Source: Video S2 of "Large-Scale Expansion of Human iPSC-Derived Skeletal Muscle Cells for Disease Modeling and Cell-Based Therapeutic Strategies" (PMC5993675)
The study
The authors make myogenic progenitors from human induced pluripotent stem cells (iPSCs) of healthy donors and Pompe disease patients without transgenes, purify them by cell sorting (C-MET-positive, HNK-1-negative), expand them, and examine how they behave in culture and after transplantation into mice.

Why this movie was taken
It is part of testing how far purified progenitors mature in culture. Near-confluent progenitors were switched to differentiation medium (DMEM high glucose, ITS-X, 1% knockout serum replacement), which was not refreshed. The related figure shows day 8; cultures were kept up to 12 days. The exact day, donor line and disease status are not stated for this movie. Single greyscale transmitted-light view of a live culture, with no fluorescent marker, labels, printed clock or scale bar. No stimulation is described. Frame interval, real duration and scale are not given.

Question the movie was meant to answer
What do the cells do during the recording after extended differentiation, and do different cells in the field behave alike?

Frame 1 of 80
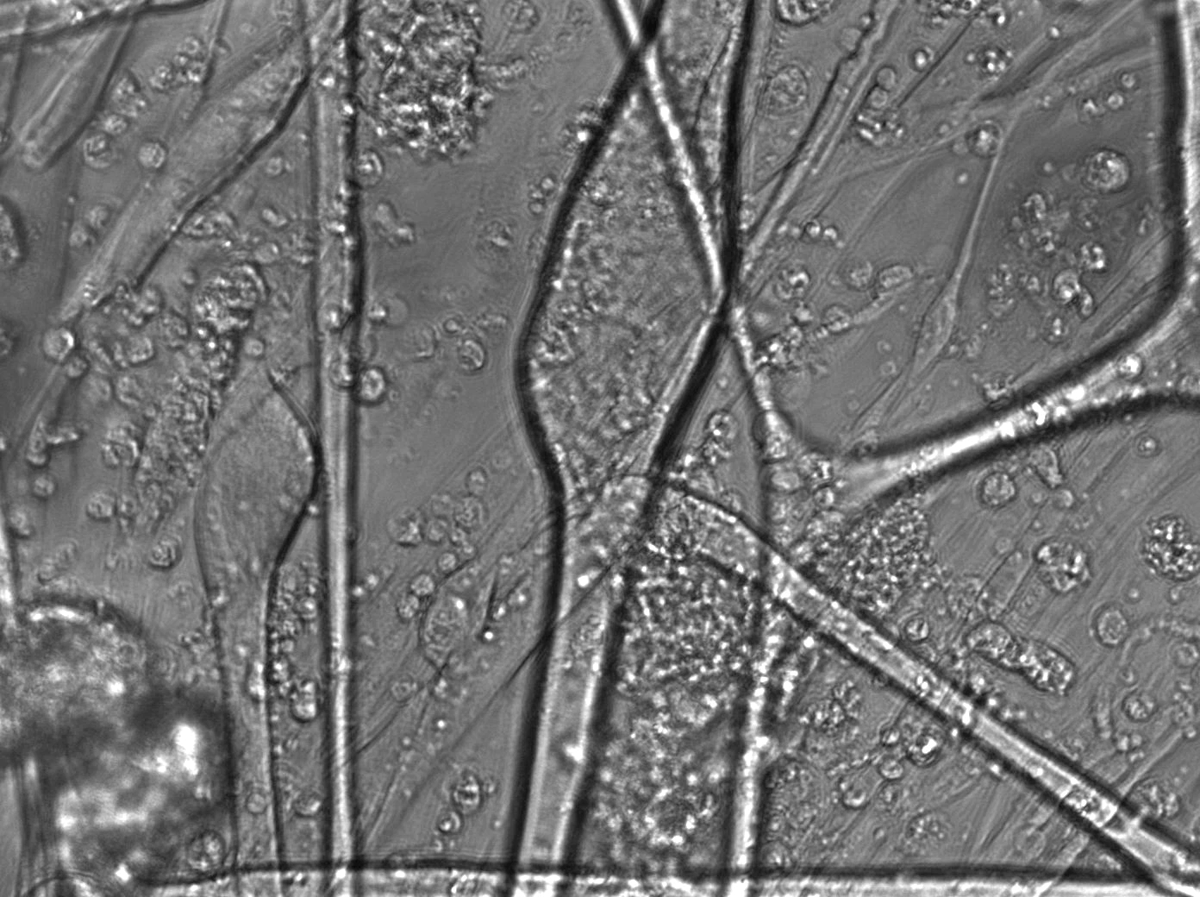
These are human muscle cells built in a dish: sorted iPSC-derived myogenic progenitors that, once growth factors were withdrawn, should have left the cell cycle and fused into multinucleated myotubes. The long, thick-edged tubes crossing the field fit that outcome. Some are straight and narrow, as if held under tension between distant attachments, while others widen into flat, granular sheets or branch where they meet. Thin spindle-shaped cells between them are probably unfused progenitors or other mononucleated cells, and the granular clumps and scattered vesicles are probably remnants of dead cells, plausible in old medium that was never refreshed.

In maturing myotubes generally, actin and myosin assemble into sarcomeres, and membrane depolarisation makes the sarcoplasmic reticulum release calcium, which lets myosin pull on actin. Cultured myotubes can fire this sequence without a nerve, so the movie asks whether these do, and whether all of them do. No striations can be made out with confidence here, so sarcomere assembly remains unproven by this view.

A single frame cannot show whether any tube is contracting or relaxed. Because several tubes cross or touch, later movement must be sorted into active shortening, which draws a tube's own contents along its axis, and passive tugging by a neighbour.

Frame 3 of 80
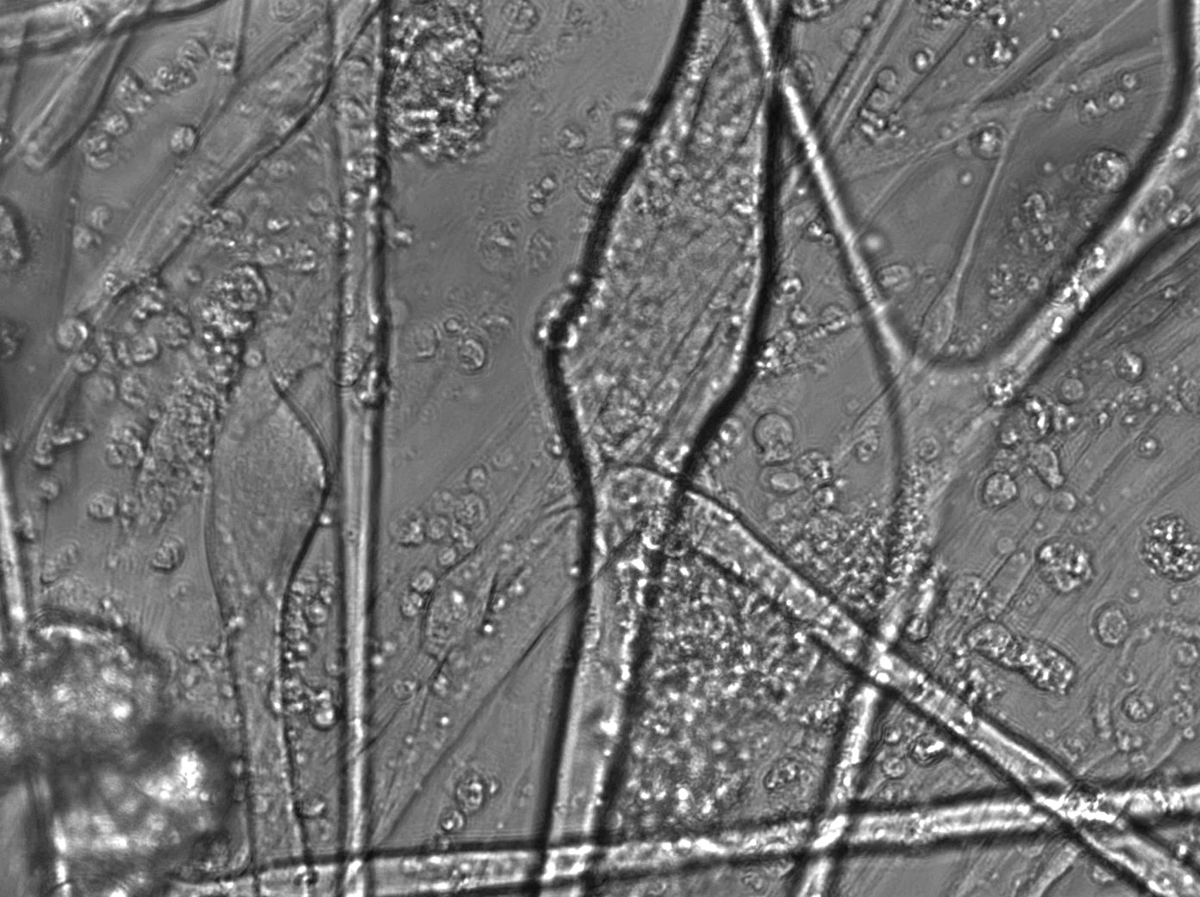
The myotubes are contracting, so at least some of these iPSC-derived cells now have a working force-generating apparatus. The branched myotube moves most. Its junction is hauled toward its thick arm, which straightens while the granules inside travel the same way, as expected if that arm or its continuation outside the field is shortening. The junction smears partway through, so the pull is fast relative to the exposure.

The thin branches are dragged sideways, and their crossing with the broad sheet-like tube slides along it, so the two are probably not fused there. The broad tube and the long tubes beside it also shift, less far, and a transverse tube swings at one end. The broad tube also draws a bead on its upper margin and a granule in its stalk about 5% closer and puckers at its shoulder, so it may be shortening itself; tilting could mimic part of this.

Vesicles on the substrate stay put, ruling out stage drift, and the oblique tube barely moves, whereas a granular clump beside the narrow tube is nudged along with it. Tubes evidently hang partly free between anchors and respond unequally. A calcium-triggered twitch is the probable cause, but no calcium is measured here.

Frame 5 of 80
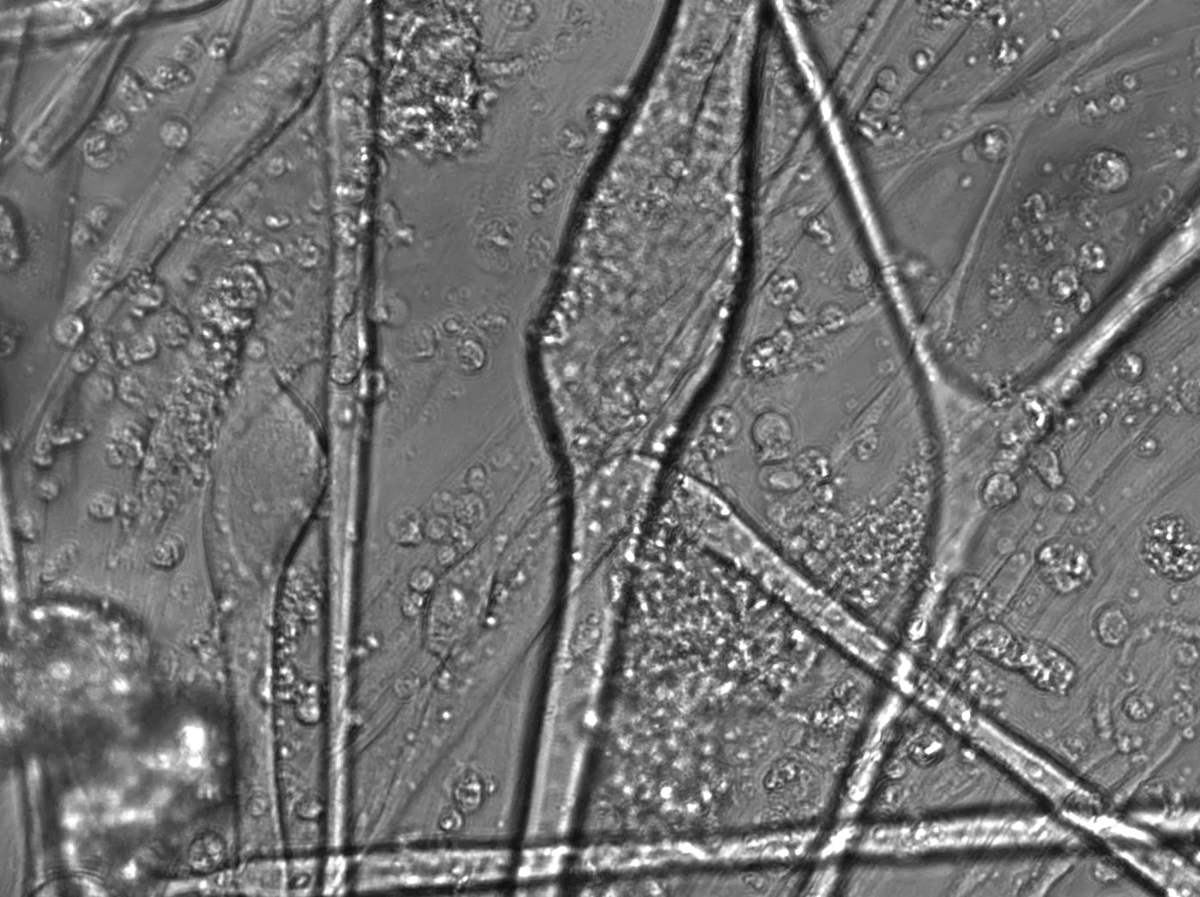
The branched myotube reaches the peak of this contraction and begins to let go. Its junction is drawn further toward the thick arm as the fork at the arm's far end is carried out of the field; then the junction stalls and starts to settle while the arm, now taut and narrow, swings back down. Because the arm's far end moves outward, limbs beyond the fork may be doing much of the pulling. The trunk sweeps off a granular patch that stays on the substrate, while its crossing with the oblique tube slides further along, again suggesting these two are not fused there.

The broad tube and the narrow tube beside it move the opposite way, mostly in the second half of the interval, after most of the trunk's shift. The branched tube cannot be dragging them in that direction. They are either relaxing from a contraction with its own, earlier timing, or recoiling from an earlier tug. The broad tube's bead and stalk granule draw slightly apart again, which would fit fading force in that tube. The transverse tube is raised a little more at the end nearer the branched tube and then starts to drop, probably passively.

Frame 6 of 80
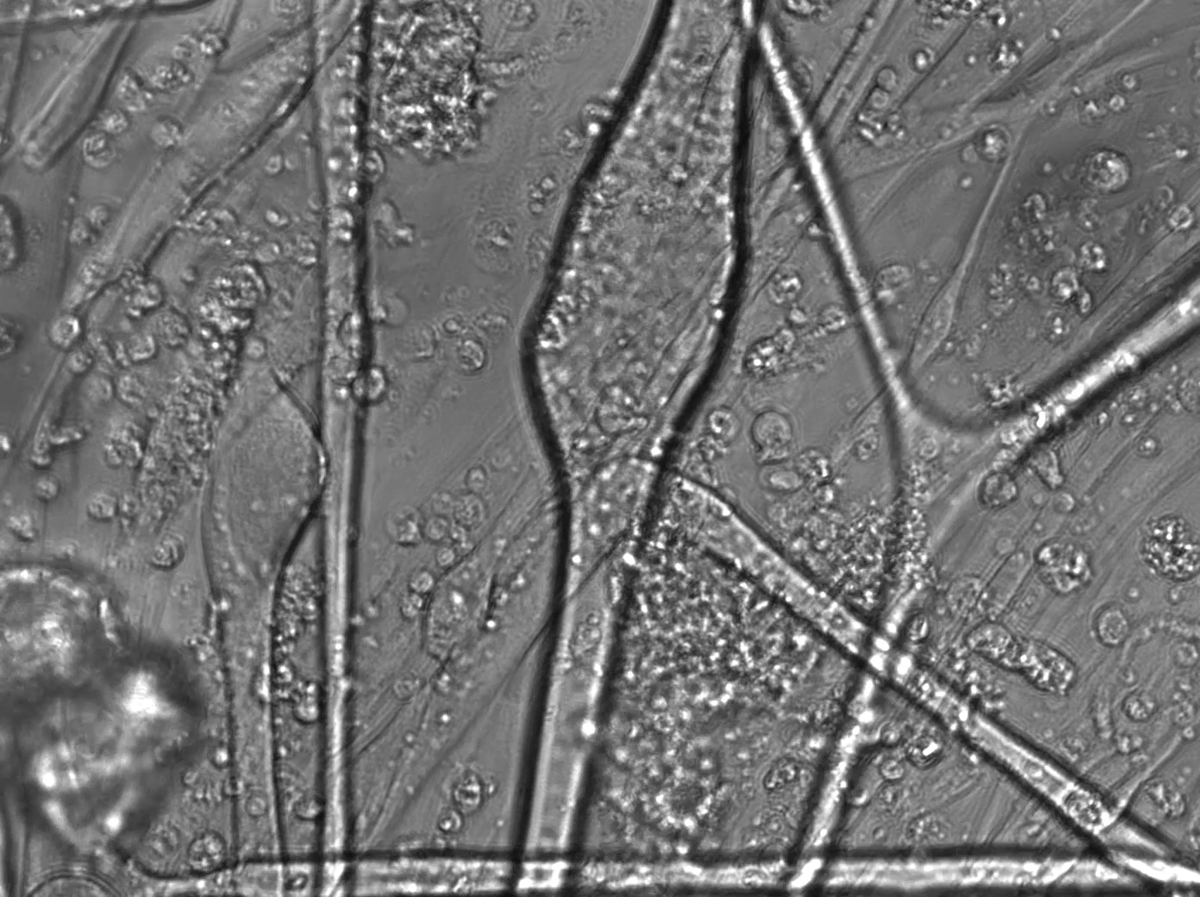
The branched myotube is now relaxing. Its junction springs back away from the thick arm, and that arm goes from taut to bowed, which fits fading myosin force with the other branches and anchors pulling the tube back elastically. In skeletal muscle generally, the sarcoplasmic reticulum ends each twitch by pumping calcium back in, but calcium is not measured here. The trunk swings back over the edge of the granular patch, and its crossing slides back along the nearly still oblique tube, so the motion is reversible rather than detachment or collapse.

The broad tube keeps moving the way it was already going, and the narrow tube has almost settled. Both set off before the branched tube reversed, so its recoil did not start their motion. The transverse tube drops at its end nearer the trunk.

A large out-of-focus cell clump makes the biggest jump in the field, further than the junction's recoil, while vesicles beside it stay put. Nothing in focus moves with it, so it is probably hauled by a separate contraction in a tube outside the focal plane or the field.

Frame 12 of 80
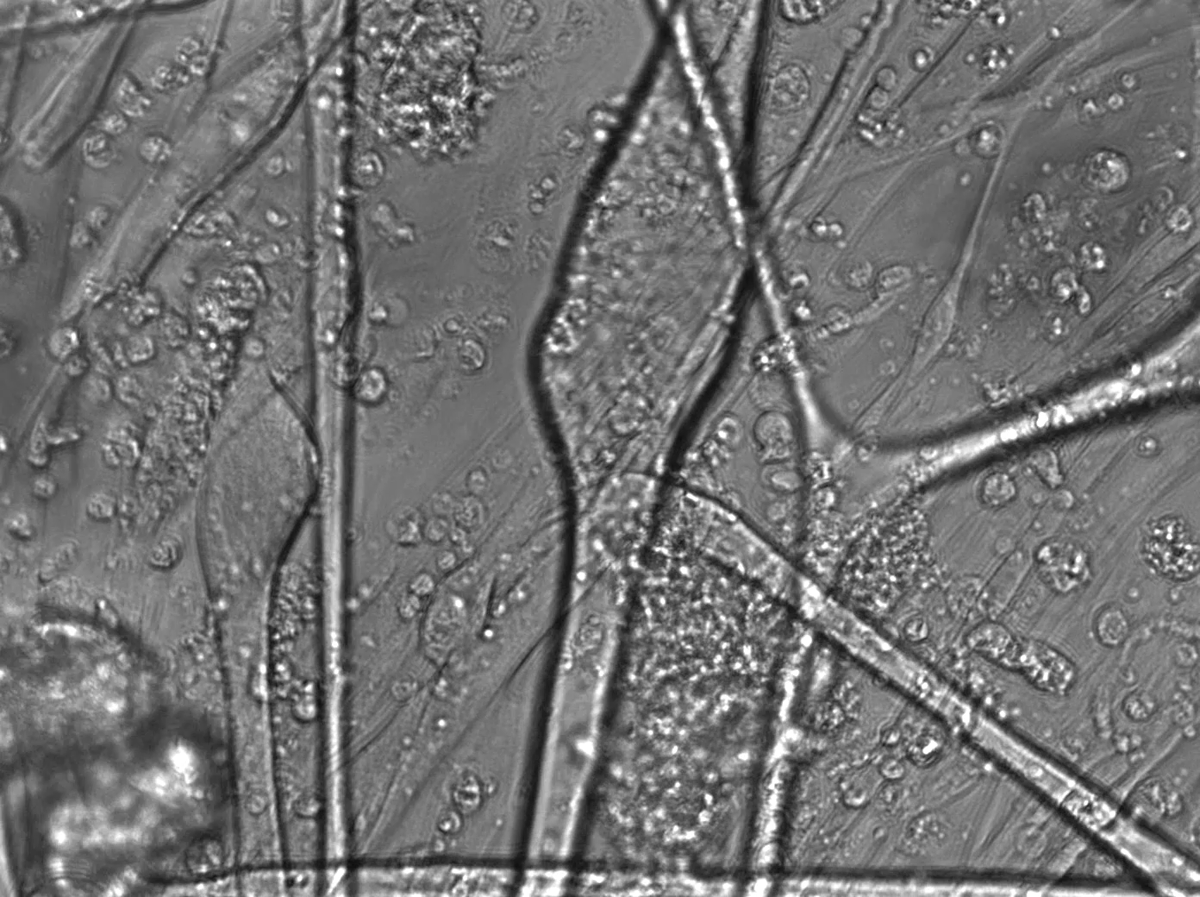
The branched myotube completes its relaxation and then rests. Its junction recoils quickly at first, slows, and is nearly still over the last few frames, as expected when myosin force fades and stretched branches and anchors pull the tube back. The thick arm now hangs slack and bowed, and the trunk has swept back across the granular patch, which stays on the substrate. The upper branch slides freely across the edge of the broad tube, so those two are probably not fused at that crossing.

The out-of-focus cell clump follows its own course: it holds its displaced position for about three frames, then swings most of the way back when the branched tube has nearly stopped. Whatever hauled it has let go on a separate schedule.

In the very last interval the broad tube, still until then, shifts at its upper end and its shoulder while the branched tube remains at rest, and the clump drops further. The branched tube cannot be towing it, so the broad tube, or muscle beyond the field sharing its anchors, is probably starting to contract by itself. That supports unequal, not fully synchronised activity across this culture.

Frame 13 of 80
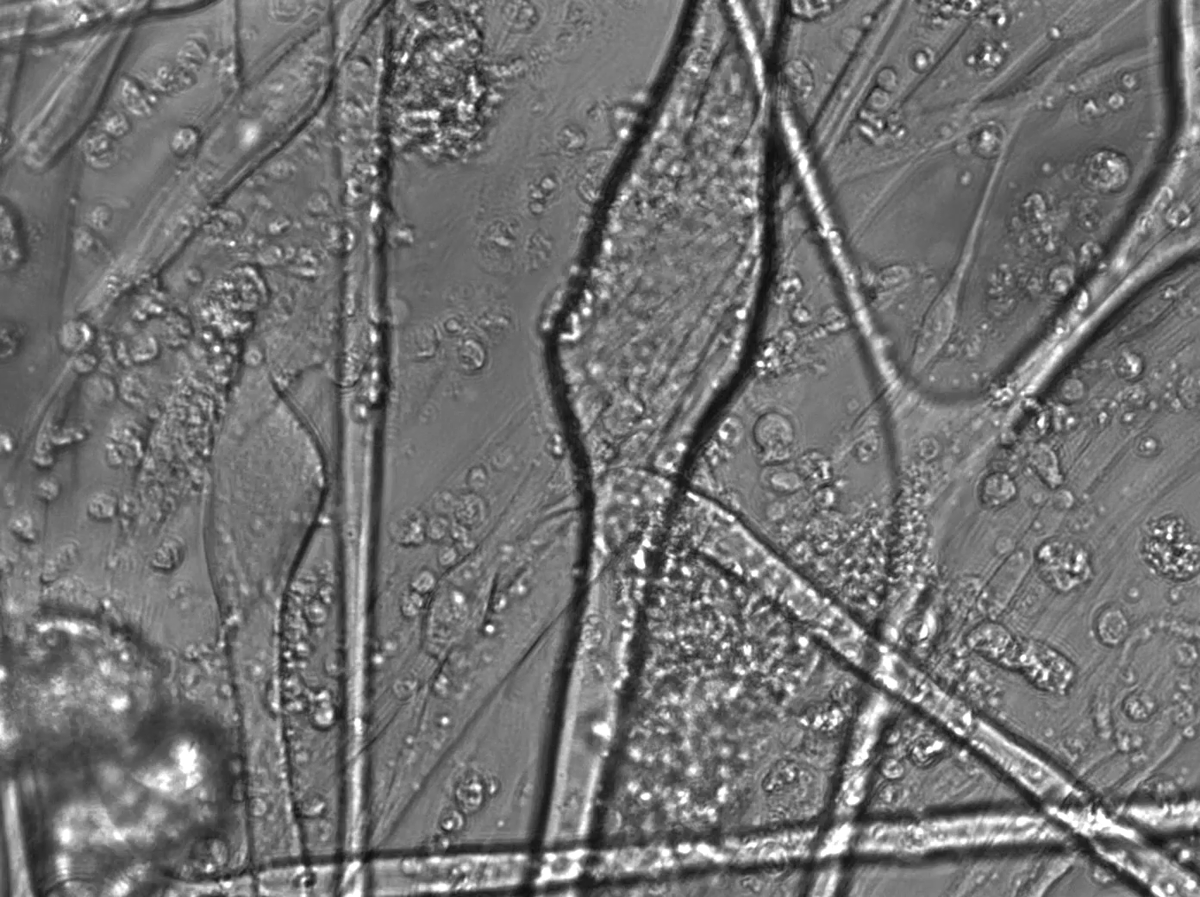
The branched myotube contracts again after its rest, and this time its thick arm seems to do the shortening. In a single frame interval its junction jumps toward the arm while a fork at the arm's far end, out of view since the first contraction, comes into the field. The two ends therefore converge, which dragging from one end alone would not produce. This revises the earlier suggestion that most shortening lay outside the field, although a limb pulling on the fork may contribute.

The trunk sweeps across the granular patch and its crossing slides down the nearly still oblique tube, while the upper branch slides along the broad tube. The broad and narrow longitudinal tubes shift the same way, and the transverse tube swings up at its end nearer the trunk, whereas substrate vesicles stay put. The broad tube had already covered over a third of its shift before this jump, so the branched tube's pull did not start it. It now draws its upper bead and stalk granule about 2% closer and puckers at its shoulder, which points to some shortening of its own. The near-coincidence suggests that the tubes are coupled, or share a trigger, with the broad tube slightly ahead. The out-of-focus clump barely moves.

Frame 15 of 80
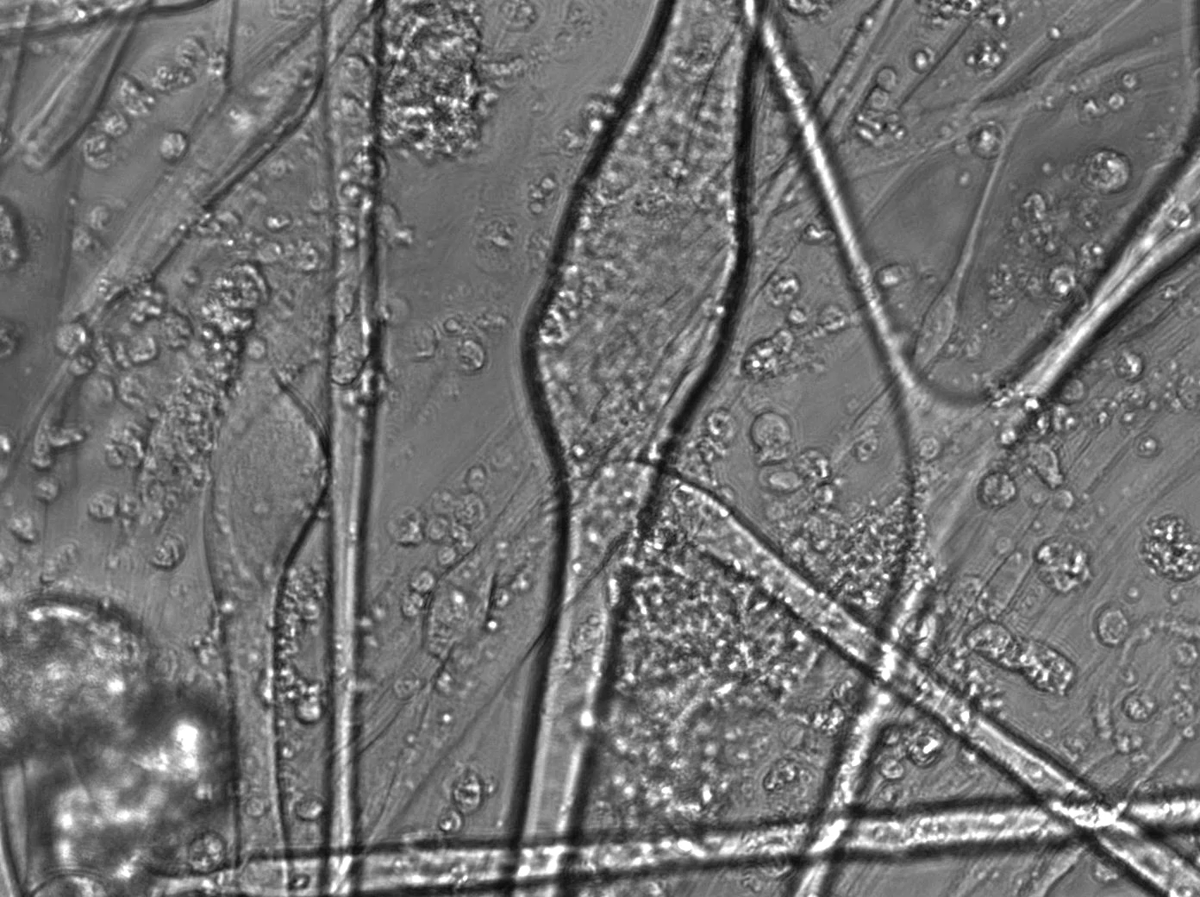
The branched myotube reaches the peak of this contraction and then begins to relax. Its junction is first pulled further toward the thick arm, faster than the fork at the arm's far end moves outward, so the arm shortens a little more. The junction then starts back while the fork keeps retreating out of view. The arm is lengthening again, consistent with fading myosin force, although limbs beyond the fork may also be pulling. The trunk follows, returning along the nearly still oblique tube almost to its earlier crossing.

The broad and narrow longitudinal tubes instead move steadily away from the branched tube, starting while it is still contracting, much as in the previous cycle. Its contraction cannot push them that way, so separate contractile activity or recoil from the shared tug remains possible. The broad tube's shoulder and a granule in its stalk draw slightly closer, a tentative hint of its own shortening, but tilting could do the same. The repeated order suggests coupled or similarly paced activity rather than wholly random twitching.

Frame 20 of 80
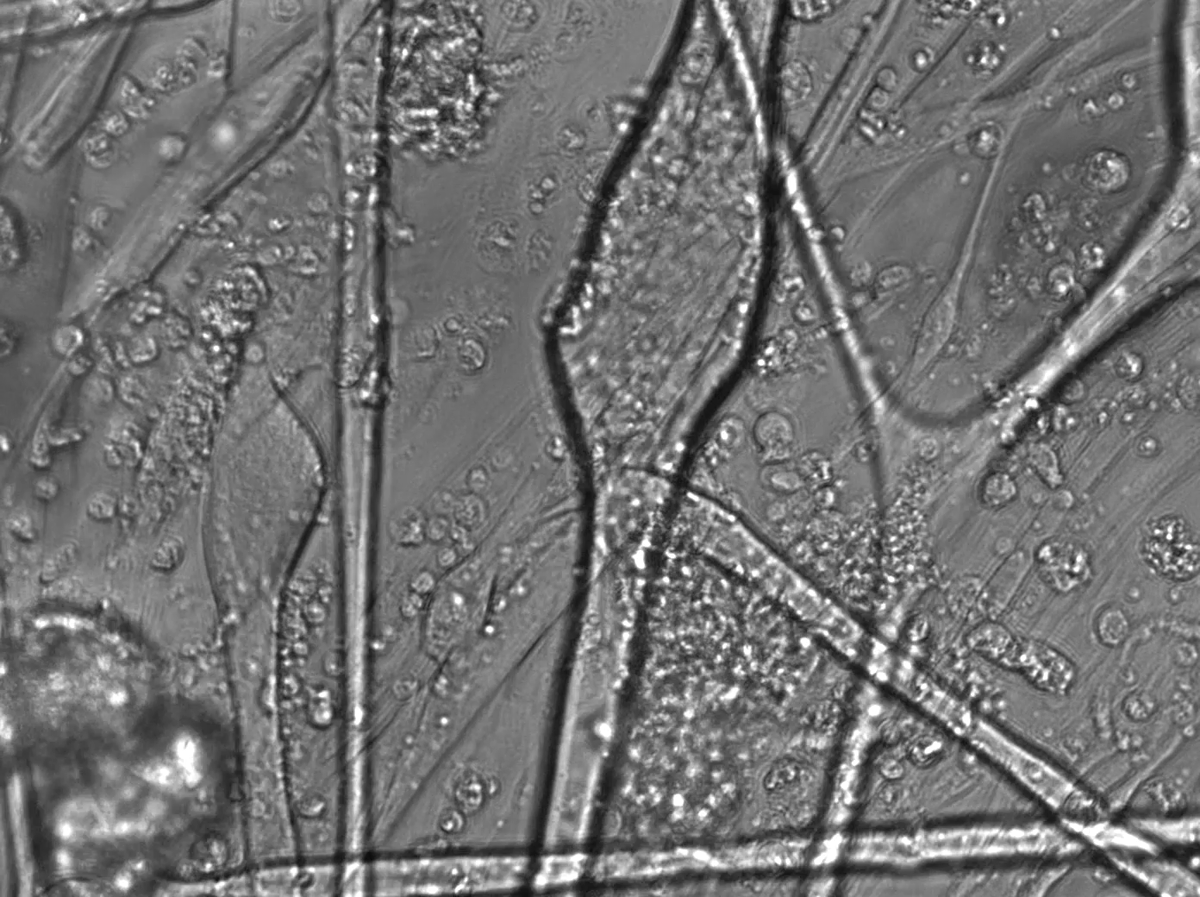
The branched myotube completes a second cycle: it relaxes, rests, then contracts again. Its junction recoils fastest at first, slows, and is nearly still for two or three frames while the thick arm stays slack. It then jumps toward the arm within one frame interval as the fork at the arm's far end re-enters the field. The ends converge again, supporting real shortening of the arm. Fast onset and slower, tapering recovery fit a twitch, with calcium release and reuptake probable but unmeasured.

The broad and narrow longitudinal tubes finish their return early, rest at about the same time, and jump in the same direction with this contraction; the transverse tube swings back up too. This jump comes seven frames after the last, so the activity looks paced and shared, through common anchors or electrical coupling. The oblique tube stays nearly still although the trunk slides along it in both directions, so participation remains unequal. The out-of-focus clump shifts only modestly.

